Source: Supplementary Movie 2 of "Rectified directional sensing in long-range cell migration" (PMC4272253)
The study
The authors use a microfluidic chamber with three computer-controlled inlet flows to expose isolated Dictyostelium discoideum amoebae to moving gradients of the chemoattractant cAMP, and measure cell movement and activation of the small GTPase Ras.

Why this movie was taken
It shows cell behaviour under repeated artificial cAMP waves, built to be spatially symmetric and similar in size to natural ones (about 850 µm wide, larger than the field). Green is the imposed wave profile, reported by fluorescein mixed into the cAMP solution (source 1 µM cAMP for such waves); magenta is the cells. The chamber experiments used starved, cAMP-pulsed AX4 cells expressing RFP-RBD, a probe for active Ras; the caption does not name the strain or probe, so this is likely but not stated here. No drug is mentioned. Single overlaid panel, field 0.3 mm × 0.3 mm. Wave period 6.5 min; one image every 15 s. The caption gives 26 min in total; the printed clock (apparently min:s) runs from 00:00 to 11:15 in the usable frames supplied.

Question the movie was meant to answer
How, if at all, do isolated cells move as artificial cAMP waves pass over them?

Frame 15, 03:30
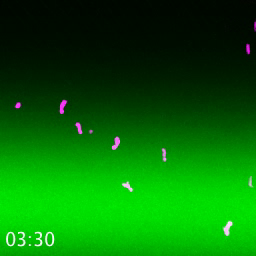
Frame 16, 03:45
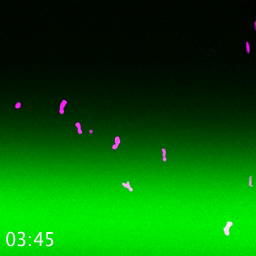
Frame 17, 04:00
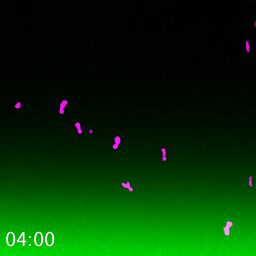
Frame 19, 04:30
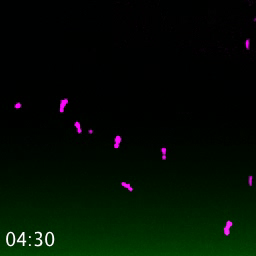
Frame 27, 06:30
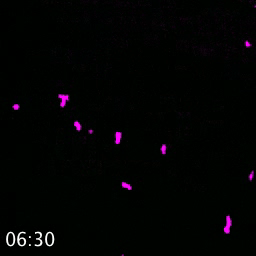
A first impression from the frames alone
Amoebae cover much of their sourceward step after the wave has gone. Fluorescein is undetectable by 04:45. Even so, two mid-field cells and the edge cell carry front and rear about 4–6 µm sourceward by 06:30, about as far as they moved while cAMP rose. A model in which cells only move on the rising slope and then stop does not cover this. Retained polarity is the likeliest cause, but the memory could sit in Ras, upstream of Ras or in the cytoskeleton.

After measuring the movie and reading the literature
Amoebae keep creeping sourceward after the wave passes
In one movie, eight moving Dictyostelium cells all drifted on average toward the source of a chemical wave after its visible part had passed, which the source paper already reports as polarity memory; most also slowed at the wave crest and sped up again as the chemical fell.

A travelling cAMP wave first points a Dictyostelium cell toward the source and then, as its back passes, away from it. The first reader noticed cells stepping sourceward after the green wave had vanished. What the movie cannot test comes first: no readable Ras or actin signal, and no cAMP reading below one display level. The cause is therefore inferred.

The step is real in this field. In frames 20-27, five of eight motile cells move 3.3-5.3 µm sourceward with both ends advancing; the other three move under 1 µm. Over four waves, cleared-phase movement is sourceward in 22 of 27 passages and eight of eight cell means, averaging 3.35 +/- 0.7 µm against 5.2 on the rising slope. Debris does not move with the waves and lateral displacement averages 0.2 µm. Against a strong version: it matched the rising step in only 5 of 27 passages, both ends advanced by over a pixel in only 15 of 27, cells E and F hardly show it, and Movie 3's single cell only draws in.

Retained polarity is the best explanation, since the waveback gradient points the wrong way, but the source paper says so already: 'cell memory as evidenced by extended cell migration in the wake of wave stimulation', with almost no active Ras late in the movement (Figs 1d and 2g). A modelling paper built on Skoge et al. 2014 describes the same memory; Skoge itself could not be opened.

A side finding remains. Speed falls to about 1.3 µm/min around the local crest and returns to about 3 one to two minutes later. The crest is slower than both sides in 20 of 27 passages, yet the second rise exceeds one pixel in only 14 of 27. Cell-mean gain is +1.5 µm/min (CI 0.6-2.7), +0.7 (0.3-1.1) without the two fastest cells, and zero in C. Its timing follows the local crest rather than the abrupt end of each wave (slope 1.1, CI 0.6-1.7). About half of displacement comes after the crest, against roughly one sixth in Fig. 1d. Supplementary Fig. 2a shows no second peak, but Fig. 5c,g plots a mild plateau-and-resume.

Verdict: a true observation, already reported and explained. The two-pulse pattern is a lead from eight cells in one field, partly visible in the paper's own plots.

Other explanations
(1) Residual cAMP below display still acting on the cells: about 10% as cause of direction. For: display clips low values. Against: its gradient should point away. Untested directly.
(2) Passive shape recovery (tail retraction): real contributor, about 10% as main cause. For: only 15/27 passages have both ends advancing; D wave 1 is front 0.0, rear 5.9 µm; Movie 3's cell simply draws in. Against as sole cause: fronts advance 10.5 µm in A and 7.0 in C in wave 1; mean front advance 2.8, rear 4.0 µm.
(3) Drift, flow drag or colour bleed: under 3%. Debris flat; cell I mean 0.0 µm in the cleared phase; thresholds do not matter.
(4) The abrupt end-of-wave reset causes the second speed rise: about 5% after a direct test. Time of the post-crest speed maximum regressed on local crest time, both relative to the reset: slope 1.1, bootstrap CI 0.6-1.7 (1 = follows local crest, 0 = follows reset); 1.2 without H. The fit uses the fastest post-crest interval of every passage, including passages with no clear surge, so it is supportive rather than final.
(5) Random persistence: low; 8/8 cell means sourceward, lateral mean 0.2 µm.

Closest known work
PMC4272253 (source, opened): nearest. Same observation and same memory explanation. What is left: the larger post-crest share and clearer slow-down and second rise in Movie 2; a milder version is plotted in its Fig. 5c,g.
PMC8664931 Cellular inertia (passages opened): models the velocities of Skoge et al. 2014 at 6, 10 and 16 min periods; long positive-velocity tail after the main peak and a smaller half-period component. Same: memory in microfluidic waves, and a formal second component. Differs: no pause and second surge described in the passages read.
PMC6555803 (passages opened): phototactic particles move counter to light pulses without memory because they turn slowly. Differs: not cells.
Skoge et al. 2014 PNAS, 'Cellular memory in eukaryotic chemotaxis': not opened (guessed id not in collection; not found by title); known here only through PMC8664931. It may already show the velocity pattern.

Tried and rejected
Stage drift and flow drag. Threshold dependence. Lateral movement as control. End-of-wave reset as trigger of the second rise. Repeat in Movie 3: negative. Movie 1: not testable. Localising the memory to Ras or actin: not possible from this movie. First tracking failed because start coordinates were offset, corrected in a check.

